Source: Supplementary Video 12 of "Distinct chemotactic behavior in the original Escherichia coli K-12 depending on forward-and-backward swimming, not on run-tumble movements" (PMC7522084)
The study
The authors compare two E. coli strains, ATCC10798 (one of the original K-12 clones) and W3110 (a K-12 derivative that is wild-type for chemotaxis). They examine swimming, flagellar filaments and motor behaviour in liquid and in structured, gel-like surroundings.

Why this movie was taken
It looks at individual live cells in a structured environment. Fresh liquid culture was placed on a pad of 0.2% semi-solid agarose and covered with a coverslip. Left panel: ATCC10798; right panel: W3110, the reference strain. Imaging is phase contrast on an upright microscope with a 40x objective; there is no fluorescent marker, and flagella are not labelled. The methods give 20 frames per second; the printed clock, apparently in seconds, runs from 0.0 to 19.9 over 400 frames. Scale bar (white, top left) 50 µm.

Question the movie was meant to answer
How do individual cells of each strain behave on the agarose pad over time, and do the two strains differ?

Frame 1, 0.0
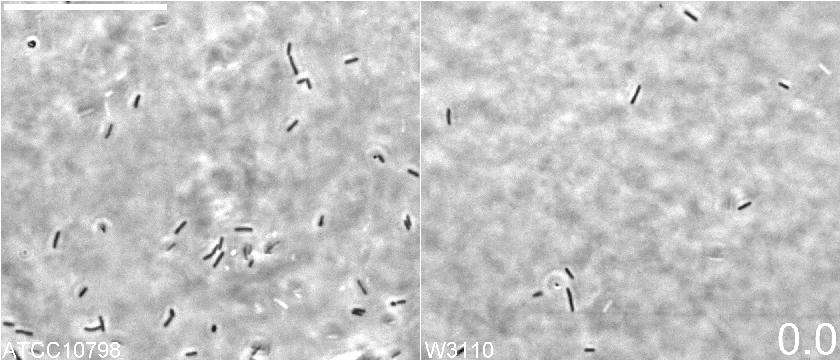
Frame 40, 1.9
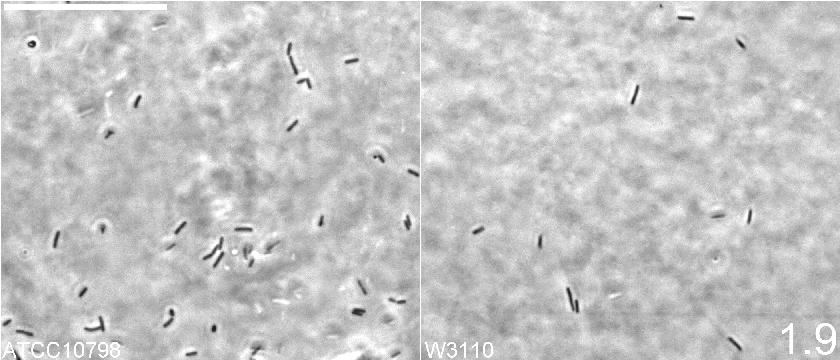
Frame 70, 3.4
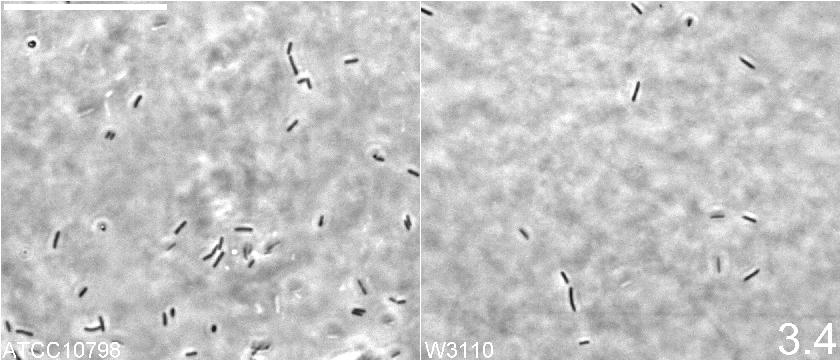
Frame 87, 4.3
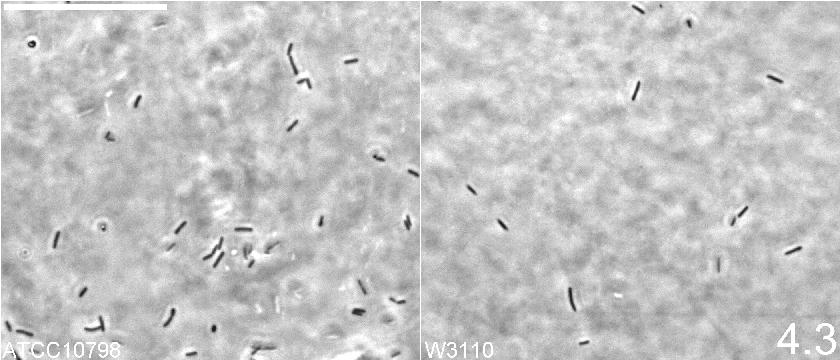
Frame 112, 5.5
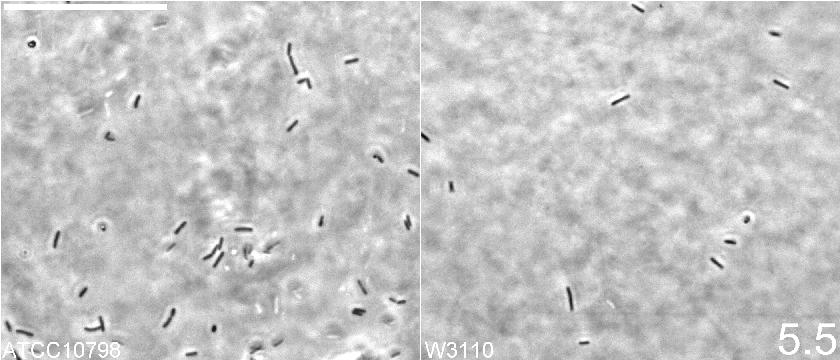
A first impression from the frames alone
Two W3110 cells appear to exchange holding places along nearly the same line. Seen: the short rod leaves the upper right spot around frames 23-35 and reaches a longer rod held at the top edge by about frame 46. After they overlap, the longer rod leaves, passes back near the short rod's outward path (frames 69-87), and stops where the short rod had been. The short rod stays behind and tips end-on. Inference: a corridor through or over the gel may link two pockets, and the arrival may have helped release the resident by contact or flow. Identity through the overlap rests mainly on the length difference.

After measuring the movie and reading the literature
Two bacteria swap resting spots in a gel
Two swimming E. coli in a soft gel traded stopping places about 31 µm apart, but they did not follow one shared narrow track, and whether the arriving cell helped free the other could not be shown.

What could not be tested comes first. There is one agarose movie, no label on the flagella and no image of the gel, so why the cells stop or leave is not shown. What follows rests on one exchange between two cells.

The exchange is real. A short W3110 cell (about 3 µm) left the upper-right spot after frame 23 and reached the top spot by frame 51. A long cell (5 µm) resting there left, and by frame 112 had stopped where the short cell had been. The bodies lie side by side at frames 48-49 and keep their lengths, so they were not confused. The picture does not drift.

At the upper right, the two cells' right-hand tips have the same median position and their bodies lie 1.4° apart. At the top, the left-hand tips also match, within frame scatter. A fixed stopping point is the likely reading, but an inference. Over the panel, tip positions of different tracks coincide no more often than chance (p=0.19 and 0.105). Position and angle together do (6 of 2157 pairs, null 1.0, p=0.008), in a test that includes the pair that prompted it.

The narrow corridor fails. The routes share ends but lie 2.6-5.0 µm apart over most of the way, and the cells passed abreast. A panel-wide sign of shared paths lost significance when possible fragments of one cell's track were merged (9.2% vs 6.3%, p=0.10).

Help from the newcomer remains open. The resident started with the tips about 7 µm apart and swam toward the newcomer, so it was not pushed. But W3110 flagella average 7.3 µm, so flagella could have met. Of 29 releases, 23 had no detected cell within 7.7 µm; the 6 that did exceed the 3.8 expected (p=0.014), while three other distances show no significant excess (p=0.096, 0.19, 0.86) and an earlier time-shifted comparison ran the other way. In a later hand-over nearby, the resident left with the newcomer about 16 µm away.

The ficoll movie had no take-over, and ATCC10798 cells on the pad did not travel. The paper reports sticking and escape by reversal in single cells, not exchange. Trapping in pore spaces is known, as are dead-end traps in agar, jam-and-reverse escape and corners that trap many E. coli. What is left as new is a single well-resolved exchange, most simply explained as two independent departures that happened to coincide.

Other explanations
1. Arrival releases the resident (body, flagella or flow): about 25%. For: onset within 1-2 frames of the approach; 6/29 releases within 25 px vs 3.8, p=0.014; 8 of 17 approach bouts within 25 px were followed by release within 0.75 s (no control rate computed for bouts). The paper's Supplementary Table 1 gives W3110 flagella of 7.3 ± 1.9 µm, so flagellar contact at a 7 µm tip gap is possible. Against: other cut-offs give 4/29 vs 2.6 (p=0.096), 7/29 vs 5.7 (p=0.19), 7/29 vs 7.6 (p=0.86); the coarser first version gave p=0.39, 0.047, 0.16, 0.59, with a time-shift null in the opposite direction, 3/27 vs 4.7 at 20 px. The resident moved toward the newcomer, so a body push is excluded. The second hand-over began at about 16 µm.
2. A narrow corridor linking the pockets: about 5%. For: common ends. Against: up to 5 µm apart, and the cells pass abreast; paths between the same ends must be near one another. The panel-wide test came out against it: path overlap of 15.1% vs 7.9% fell to 139/1507 = 9.2% vs 6.3%, p=0.10 (p=0.12 and 0.13 at 6 and 10 px) once possible fragments of one cell's track were merged.
3. Chance stop at the same points with no fixed site: about 5-10%; position-only nulls do not exclude it.
4. Identity swap, drift or splice: below 2%.
Sticky patches on glass versus gel pockets cannot be told apart and are both inside the main reading.

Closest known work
Nearest: PMC6502825 (opened, passages). Same: E. coli hop along directed paths and are trapped at tight spots set by the pore space, then reorient and leave. Differs: 3D hydrogel packing, dilute to minimise cell-cell interaction; the passages read do not mention two cells using one trap.
PMC7522084 (source, opened): same strain and gel, stick and escape by reversal, single cells only.
PMC8092623 (opened, passages): right-angled corners of microchannels trap E. coli and show as bright spots in density maps pooled over cells, so fixed places stopping many cells are known; engineered walls.
PMC12205082 (opened, passages): P. putida in agar, mechanical traps and dead ends often left by the way in; other species.
PMC7326100 (opened, passages): jammed E. coli escape by reversal; reversal frequency rises with cell density, so a neighbour's effect on reversal has precedent, through blocking.
PMC13092526, PMC13188907: search abstracts only.
Left as new: one recorded two-way exchange with tip-level matching poses, n=1.

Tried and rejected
Panel-wide path guidance: first seemed significant, not after merging possible track fragments; withdrawn. The merge is deliberately generous and may also join different cells, so it lowers power. Tip coincidence by position alone: not above chance. Neighbour-triggered release: mixed, one cut-off of four. Short cell's second exit along the first route: no, diverges. Third cell at the upper-right spot, f213-265: about 15 px (4-5 µm) away at another angle, not the same pose. Cell at f166-184 along the 'corridor': about 19 px (6 µm) off. Limits: tracker breaks, defocused cells missed, one focal plane; the 29 releases come from 15 possible cells and are not all independent.

